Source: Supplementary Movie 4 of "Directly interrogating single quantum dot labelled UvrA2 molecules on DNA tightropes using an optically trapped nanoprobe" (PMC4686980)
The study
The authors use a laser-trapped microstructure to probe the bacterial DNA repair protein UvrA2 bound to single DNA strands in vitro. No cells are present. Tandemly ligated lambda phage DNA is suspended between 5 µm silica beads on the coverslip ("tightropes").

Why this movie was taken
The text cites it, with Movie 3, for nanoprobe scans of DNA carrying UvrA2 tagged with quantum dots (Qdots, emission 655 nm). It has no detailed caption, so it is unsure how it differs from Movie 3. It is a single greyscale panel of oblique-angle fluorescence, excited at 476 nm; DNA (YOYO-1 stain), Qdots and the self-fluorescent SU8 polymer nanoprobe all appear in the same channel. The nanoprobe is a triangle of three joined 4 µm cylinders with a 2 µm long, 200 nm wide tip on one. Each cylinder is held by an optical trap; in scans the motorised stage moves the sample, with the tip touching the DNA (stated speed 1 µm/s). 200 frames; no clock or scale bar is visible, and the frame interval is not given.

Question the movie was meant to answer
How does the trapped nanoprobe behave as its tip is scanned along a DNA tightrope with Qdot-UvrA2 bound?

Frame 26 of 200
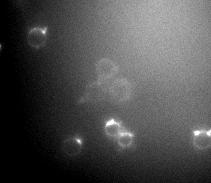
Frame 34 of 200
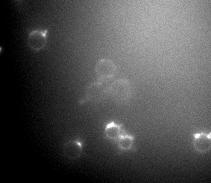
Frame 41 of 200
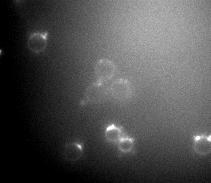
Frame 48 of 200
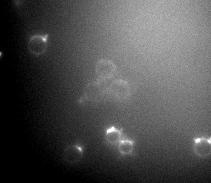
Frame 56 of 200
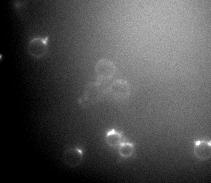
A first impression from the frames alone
Stick-slip of the loaded tip, followed within a few frames by a fluorescent object leaving it. Seen: the tip end is carried with the bead-anchored sample by about 0.8-1 µm up to frames 43-44, recoils about 0.5 µm within four frames while the stage keeps moving, and from about frame 50 a separate spot leaves the tip and travels with the beads. Inference: the tip caught on something on a strand, possibly Qdot-UvrA2 or a DNA clump, and passed it under load. Scaling the 0.21 µm per 3.4 pN quoted from the paper's supplement linearly would put the peak near 13-16 pN. That is above the 'few piconewtons' in the summary, but it is unreliable because the probe rotates and this tip motion is not the calibrated displacement. A catch on bare DNA would look alike.

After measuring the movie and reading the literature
Trapped probe catches on, then slips past, dot
As the DNA is moved along, the tip of the laser-held probe is dragged about a micrometre, snaps partly back, and a glowing spot then appears on its far side; this is the probe-slips-past-protein event that the source paper itself reports and measures.

What cannot be tested here comes first: the spot's molecular identity (one colour channel), the true force (this probe's calibration is not given), and a matched along-strand scan of bare DNA as a movie.

The event is real, and it is what the paper set out to show. In Movie 4 the stage carries the beads about 22 pixels (5.6 um) and back. The tip is dragged about 1.1 um by frames 42-43, with the probe turned by some 8 degrees. Between frames 43 and 47 it snaps back 0.73 um (0.57 um along the scan) while the stage moves on. The largest four-frame jump is 3.1 pixels against a rest noise of 0.4 per axis.

The spot did not leave the tip; the tip passed the spot. From frames 60 to 115 it follows the beads to 0.26 pixel rms. Extrapolated back, it lies about 0.4 um from the tip at the slip and beyond it afterwards. Before contact it is not resolved in this movie.

Movie 3 fills that gap. There the spot is seen before contact, meets the tip, coincides with it to within 0.5 pixel at frames 30-33, and is left behind at the slip. A second slip in the opposite direction follows at frame 74, and the spot ends at its starting sample position within about a pixel. Thus slips occur in 2 of 2 outward sweeps and 1 of 2 return sweeps; the missing one is in Movie 4. Movie 2, a sideways push on DNA, shows none in two pushes.

The paper states this mechanism, cites Movies 3 and 4 for it, and plots sawtooth traces with 144 yield forces. The suggested 13-16 pN overestimates; the paper's recipe with typical stiffness gives about 9 pN, inside its 0.22-12.9 pN range. The nearest other paper opened, PMC3670887, shows the same friction-barrier principle with EcoRI and a DNA loop.

Measurements against a simple picture: the probe does not fully return after slipping, and its offset grows to 0.42 um before unwinding, like the unreleased ramp in Figure 3. Movie 3's mid-scan track is looser (0.86 pixel) and extrapolates 3-4 pixels from the seen starting place, so the DNA may flex. A junction flash accompanies load in 2 of 3 slips but reverses in the third; out-of-plane pitching is possible but untested. Nothing new about UvrA2 remains.

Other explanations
1. DNA tangle or Qdot aggregate rather than one UvrA2 (about 10-15%): cannot be separated in one channel. The paper itself found 5 of 17 complexes with two Qdots, without higher force. Against a generic bare-DNA catch: its bare-DNA scans stay under 20 nm and 0.5 pN.
2. Catch on something unseen, spot passing by chance (about 5%): against, spot and tip coincide at the slip in 2 of 2 outward sweeps. For: in Movie 4 the offset grows after the slip (0.25 to 0.42 um), so a second, unreleased contact probably exists; Figure 3 and Supplementary Figure 4 show a similar ramp unwinding at stage reversal.
3. Obstacle pushed along or detached: against, Movie 3 sample position is the same before and after, within about a pixel. In Movie 4 only positions after the slip are resolved, so a short push there is not excluded. Movie 3's mid-scan fit is looser (rms 0.86 px, slope 1.07) and, extrapolated to the start, misses the seen spot by 3-4 px, so DNA flexing or small shifts during loading remain possible.
4. Tracking, focus or splice artefact: rejected; recoil far exceeds rest noise and three cylinders move in concert.

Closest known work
PMC4686980 (source, opened and read): same event, mechanism, force range and controls; only the frame-by-frame trace of this movie is extra. PMC3670887 (opened, passages read): a DNA loop slid along lambda DNA is halted by bound EcoRI, loads, then slips across in both directions; same friction-barrier principle, but label-free, with a DNA loop as probe and another protein. Other hits were seen only as titles and openings; none looked closer. What is left as new: nothing biological.

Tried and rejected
Large templates that included bright beads locked on the beads and were discarded. The tip-based 13-16 pN was replaced. A return-sweep catch in Movie 4: largest jump 1.3 px at frame 140, not convincing. Spot before contact in Movie 4: predicted place lies in the tip blob, no separate spot at frames 1-34 or 156-200, inconclusive. In Movie 3 the tip tracker picks the spot instead of the tip at some frames (13-17, and 77-90), so the cylinder track was used for slip. Movie 2 is only a partial control.

